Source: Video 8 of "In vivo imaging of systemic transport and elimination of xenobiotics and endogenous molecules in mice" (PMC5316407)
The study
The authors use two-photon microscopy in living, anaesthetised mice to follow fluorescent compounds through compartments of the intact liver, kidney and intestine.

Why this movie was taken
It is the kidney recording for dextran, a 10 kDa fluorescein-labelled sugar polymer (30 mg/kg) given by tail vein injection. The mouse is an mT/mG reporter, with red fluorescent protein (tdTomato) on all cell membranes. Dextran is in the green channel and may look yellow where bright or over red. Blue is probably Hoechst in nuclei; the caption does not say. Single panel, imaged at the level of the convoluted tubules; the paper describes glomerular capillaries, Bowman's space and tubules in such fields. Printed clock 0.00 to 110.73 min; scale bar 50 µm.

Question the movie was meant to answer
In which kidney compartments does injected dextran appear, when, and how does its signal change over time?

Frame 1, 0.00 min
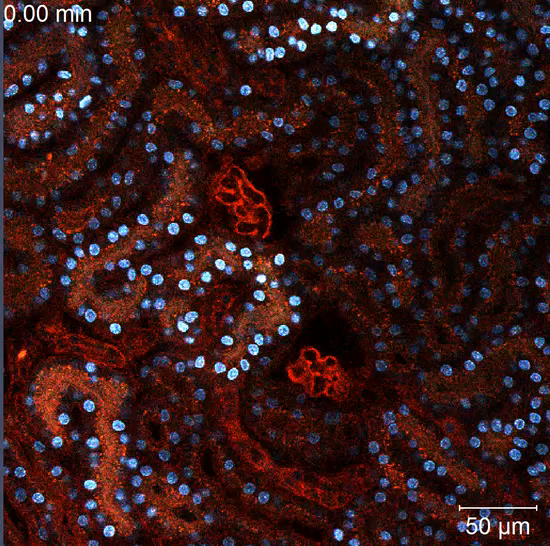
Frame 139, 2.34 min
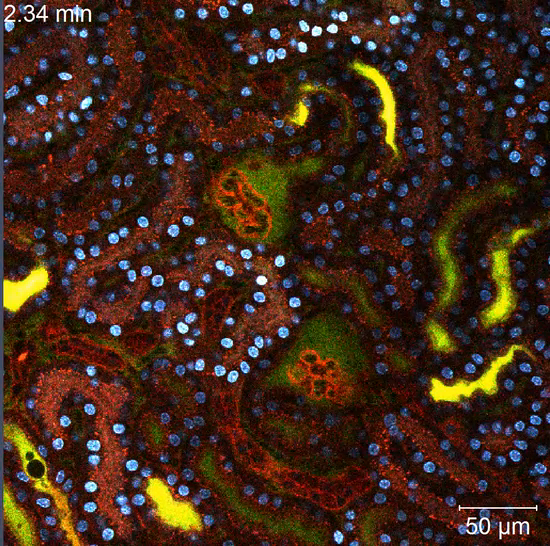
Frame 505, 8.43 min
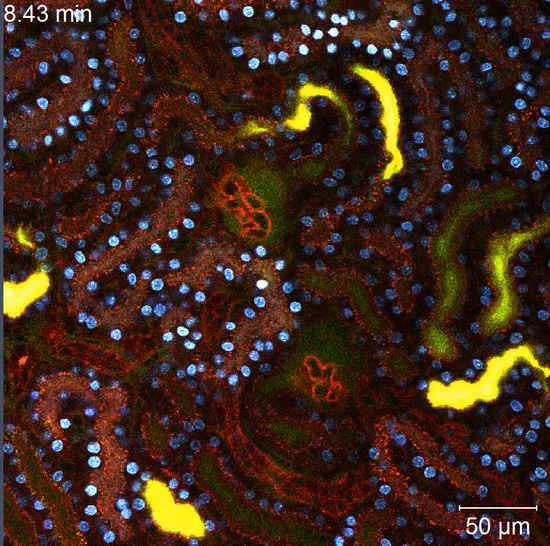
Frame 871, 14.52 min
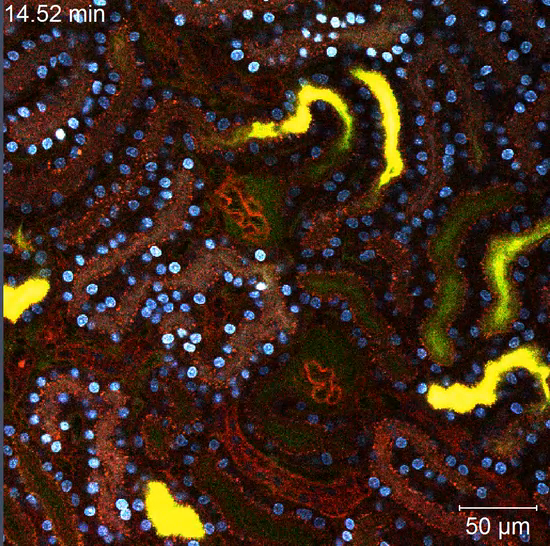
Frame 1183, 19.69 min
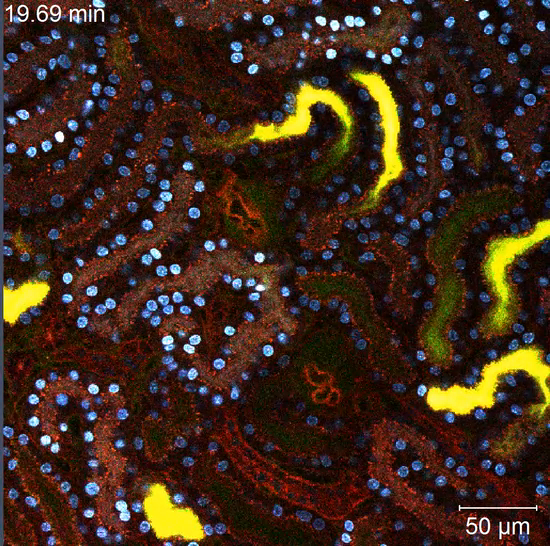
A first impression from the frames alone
Round dextran-excluding body creeps downstream, with a narrow lumen ahead of it and a wide one behind. Seen: a sharply bounded round body about 10 µm wide excludes dextran, lacks clear nuclear or membrane label, and moves slowly between 2.34 and 2.75 min. The lumen around and behind it is broad and dextran-rich, while the stretch ahead looks like a thin strip in which dextran is mixed with membrane signal. Known: casts, shed cell fragments and droplets can occur in tubules, and a partial plug raises pressure behind it. Inference: the wide-to-narrow step across the body is what a moving partial plug would produce, an addition to the notes. Obliquely cut tubule could give the same taper. Its entry with the tracer front may be chance or may mean that the injection or a flow surge dislodged it.

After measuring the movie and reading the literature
Drifting blob drags a kidney tubule's wall
In one tubule of a living mouse kidney, an unstained blob about 11 micrometres wide creeps along for a minute and a half, the step from wide to narrow channel moves with it, and nearby wall nuclei are pulled several micrometres downstream and partly spring back.

What cannot be tested comes first: pressure, flow and the body's identity, and any widening behind it free of display saturation. There is one event, in one tubule and one plane.

The first reader saw a round, dextran-free body moving down a tubule at the lower left, wide lumen behind and thin lumen ahead. That is in the pixels. The body is a sharp ellipse of about 10 by 12 µm, without nuclear stain, with small dark satellites. It is in view from about frame 121 to 211. It creeps at about 0.4 µm/s, then jumps to about 1.4 and leaves at about 1 µm/s.

Does the taper belong to the tubule or to the body? It moves with the body: a fixed site is 5-6 µm wide while the body is upstream, 15 µm at passage and 7 µm soon after. Since dextran saturates, I followed nuclei. Four of five cross-tubule pairs close by 1.5-3 µm while the body is upstream and reopen near passage; four control pairs stay within about 1 µm. Five of nine wall nuclei, on both walls, are pulled 3.9-6.75 µm downstream, peaking as the body arrives, then recoil partly. A fixed oblique cut or a wall fold cannot do this. A close-fitting, leaky plug can.

Several measurements go against a simple plug. Four of nine nuclei are not timed to the body. Downstream nuclei had already shifted 1-2 µm together before it arrived. After passage most pairs only return to baseline, so nuclei do not confirm the widening behind that dextran shows, while dextran shows little of the closing ahead that nuclei show. Bright fluid leads the body by up to 15 µm. A neighbouring tubule brightens and clears at the same time with no body seen. A concentrated slug of fluid may therefore be a driver, with the body partly a passenger; I give that about one in four.

In other movies the count is 0 of 1: the second dextran kidney movie shows no such body, and the two CLF movies cannot test it.

The passages read in the source paper, with Figures 5-7 and the legends, do not mention it; the stills and traces miss its time and place. The nearest opened paper shows debris moving and blocking tubules after severe ischaemia in rats. What remains new is one body followed together with drag and partial recoil of the wall, in a mouse with no reported kidney injury: a new case of a known kind.

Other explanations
1) Passenger on an advancing slug of concentrated fluid that reopens a narrow lumen, about 0.25. For: fluid fills the stretch ahead at 176-181 before the body accelerates; an early common nuclear shift; the neighbouring lower-left tubule brightens and clears at the same time with no body seen in view (green 65 at frame 111, 200-210 at 171-211, 163 at 216). Against: 5 of 9 drag peaks and the maximum width are timed to the body. The neighbour's width was not followed as a control.
2) Fixed oblique taper, about 0.02: the same site goes narrow, wide, narrow.
3) Wall fold, about 0.03: the body is enclosed by dextran and travels about 50 µm.
4) Tissue drift or focus, about 0.03: references subtracted, control pairs stable; no z-stack, so a z shift may add to size changes.
5) Saturation: probably inflates the width behind, and no saturation-free width could be made; it cannot move nuclei.
6) Injection dislodged it: untestable. It appears about 1.5 min after first tracer.

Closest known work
Nearest: PMC8050301 (opened, passages), intravital two-photon of rat kidney after severe ischaemia-reperfusion: blebs, casts and debris detach, move with antegrade and sometimes retrograde flow, lumens narrow, and debris clearance improves patency. Same: moving and blocking luminal debris. Left as new: one body followed with wall nuclei dragged and recoiling, without a deliberate kidney injury. PMC3044688 (opened, passages): bacteria-filled rat nephrons lose dextran flow; static and infectious. PMC8988037 (opened, passages): review, nothing matching found. PMC12996993 (not opened; abstract): casts after ischaemia in fixed tissue.

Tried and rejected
Lasting opening of the lumen: red centre-to-wall ratio 0.91-1.09 at 66-106 and 0.62-0.74 at 281-301, but 0.55-0.87 before dextran, and dextran bleeds into red; not claimed. Washout caused by plug release: the neighbour falls at the same time without a visible body; not claimed. Distension behind the body: not confirmed by most nuclear pairs; not claimed. Automatic hole search: finds the known body at 141-211 but misses it at 126-136, and finds none in later sampled frames; in MOESM12 the hits compared with the picture matched ROI circles or the edge, and not every hit was inspected; it is uninformative in CLF movies (checks empty, 15). The first detector picked tissue and was replaced. Axial position at frame 126 in a check (70.5 µm) is a wrong pick and was not used.

